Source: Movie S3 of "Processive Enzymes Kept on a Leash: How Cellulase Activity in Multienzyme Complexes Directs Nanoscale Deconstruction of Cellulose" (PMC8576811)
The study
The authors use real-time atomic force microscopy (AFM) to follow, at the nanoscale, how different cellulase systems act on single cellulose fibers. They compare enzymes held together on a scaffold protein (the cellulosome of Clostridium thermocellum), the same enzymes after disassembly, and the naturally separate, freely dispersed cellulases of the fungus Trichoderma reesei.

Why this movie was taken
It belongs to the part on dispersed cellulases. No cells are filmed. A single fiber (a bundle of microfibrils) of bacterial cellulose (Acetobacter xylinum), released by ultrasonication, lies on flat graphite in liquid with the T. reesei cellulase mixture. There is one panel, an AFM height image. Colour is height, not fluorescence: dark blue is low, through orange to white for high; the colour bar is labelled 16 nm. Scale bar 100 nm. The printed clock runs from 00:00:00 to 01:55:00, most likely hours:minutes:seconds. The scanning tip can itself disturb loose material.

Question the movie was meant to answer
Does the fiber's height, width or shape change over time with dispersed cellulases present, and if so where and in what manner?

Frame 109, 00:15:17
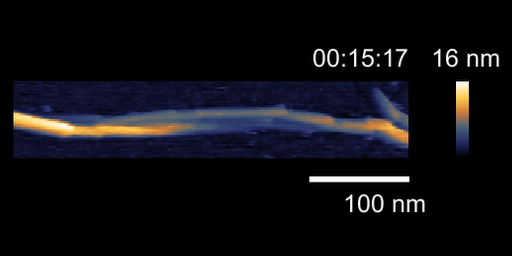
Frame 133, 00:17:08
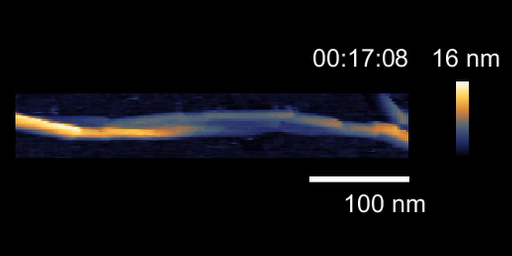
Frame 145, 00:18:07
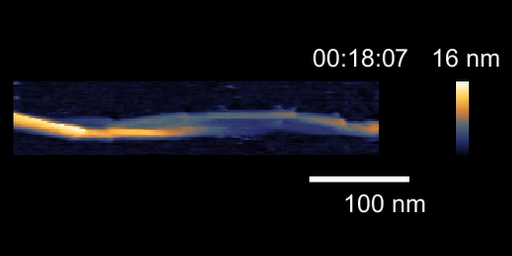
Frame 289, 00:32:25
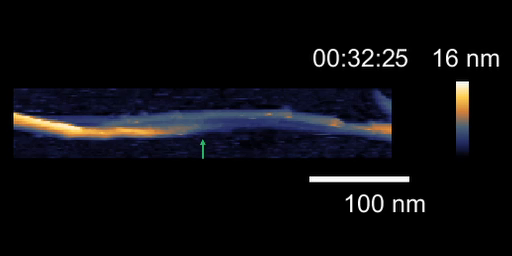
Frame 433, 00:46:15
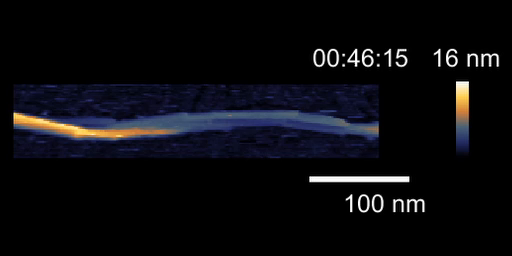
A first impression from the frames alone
The stretch that vanishes at 01:40 roughly matches one original segment bounded by two early steps. Seen: early scans show a raised middle segment about 90 nm long (my estimate) between an inner and an outer step. At 01:40:13 a stretch of roughly 80 nm drops almost level with the graphite, while the strand on one side and the far segment on the other still stand with clear ends. The gap lies close to the old segment. Inference: the bundle may disassemble in whole units set by microfibril overlaps, each sinking along its length, instead of from one moving front. Fewer layers at that place, or sweeping off of a loosened unit by the tip, would look similar.

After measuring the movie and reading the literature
Thinned cellulose fiber vanishes stretch by stretch
In the one fiber where this could be measured, a stretch of about 90 nanometres was lost almost evenly along its length near the end of digestion by fungal enzymes, between two places that had shown small steps over an hour earlier, but the middle of this stretch had also been one of the thinnest parts of the fiber from early on.

The tests that would decide this are missing or went against the stronger reading: no second fiber could be measured, no images with the tip withdrawn exist, and the inner boundary could not be followed up to the loss. The claim concerns one gap in one fiber.

A cellulose fiber is a bundle of fibrils that start, end and overlap at different places. The question was whether the stretch that vanishes near 1 h 40 min is a unit visible early on. I converted colour to height, aligned 187 scans and corrected a 14 nm jump shared by three landmarks. At 16-21 min a slightly raised segment lies between two steps about 89 nm apart. The gap that opens near 100 min is 87-96 nm long, and its edges lie within about 5 nm (inner) and 10 nm (outer) of those steps. The inner edge stays at 276-280 in five of five scan groups from about 99 to 106 min; the outer edge is well fitted in only three of nine. All 15 height bins inside the gap fall below 1.2 nm at 99.0-100.7 min. The next outward stretch follows at about 103.6 min and the inner strand at 106-112 min. No front is seen inside the gap, at 2-3 min resolution.

This does not show that a fibril unit was lost as a whole. The stretch sank gradually for over ten minutes. Its middle was among the thinnest places at 16 min, and early cross-section predicts the order of loss (rank correlation 0.80; for peak height it drops to 0.56 at 68 min). Thinning of an uneven bundle would open a gap there. Against thickness alone, timing changes sharply at the outer step, which persists until the loss, so a fibril end probably sets that edge. Against the unit reading, the inner step is lost after about 50 min, the late inner edge looks like the tip of another strand, only two of four late boundaries match early steps, and a further stretch was lost directionally. Tip removal of the last remnant is not excluded.

In the four other movies opened, two show internal gaps by eye; in the T. reesei one the gap widens from one side.

The paper knows the event: the fitting caption says degradation starts at an internal defect at 1 h 35 min. Fig. 3A stops at 71 min. The nearest other paper describes stepwise removal of whole fibrils from defects and ends. What is left as new is only the comparison with the early steps. I read this as ordinary thinning of an uneven bundle, with an old fibril end probably fixing one edge.

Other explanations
(a) First reader's reading: a fibril unit bounded by overlaps is lost as a whole. Probability about 0.2. Tests it needs: an inner boundary traceable to the loss (run, came out against), the same match in another fiber (not available), other late boundaries matching too (2 of 4 match). For: both gap edges lie near old steps; flat timing in 15 of 15 bins; 375-417 also drops together. Against: the inner step cannot be traced after about 50 min (fits scatter 254-277); at 87-94 min the inner edge lies at the tip of a tapering inner strand that seems to recede and stall; the distal stretch does not end clearly at the distal step, which had moved to about 427; the stretch 168-228 shows a slope in timing (-0.073 min/nm, p=0.01), that is, directional loss. Random placement gives both edges within 4-8 nm of early boundaries in about 2-12 percent of cases, with boundaries chosen after looking and an observed mismatch of up to 10 nm, so the match is not strong statistical evidence.
(b) Tip sweeps off a loosened remnant. Probability about 0.1. For: remnant is 1-2 nm, streaks are present. Against: gradual sinking, no displaced piece seen; caption of Fig. S11 reports no change without enzyme over 60-90 min, on whole fibers only.
(c) Line levelling or overlay artefact. Probability about 0.05. For: dark halos along the fiber. Against: the inner strand in about the same rows kept its height; the edge persists without the box.

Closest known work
PMC8576811 (source, opened): the same event, called degradation starting at an internal defect, with continuous thinning. PMC9442579 (passages opened; nearest other paper): same group; endo- and exocellulases remove whole fibrils in discrete multilayer processive steps starting at defects and fibril ends; same idea of local multilayer loss from structural sites, but stepwise and directional, not even loss of a bounded stretch. PMC13010264 (passages opened): peeling, thinning and shortening of nanodomains by cellulases, removal of fibril segments by the cellulosome. PMC9968341 and PMC4828794 (only openings of abstracts in search results): breakage at inner-broken regions; peeling of microfibrils. Left as new: only the comparison of gap edges and timing with the early steps, in one fiber.

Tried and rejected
Tracing the inner step through the whole movie: lost after about 50 min. Distal edge match: ambiguous, the distal step drifts outward by about 9 nm relative to the outer step and the late edge is at 412-417. Frames before 15:17: inconsistent scale. Correlation with height at 95 min: no value, a bin was missing. Gap edges in si_005: the measurement failed, mostly because of the annotation box. Late outer-edge fits after about 103 min: unreliable.

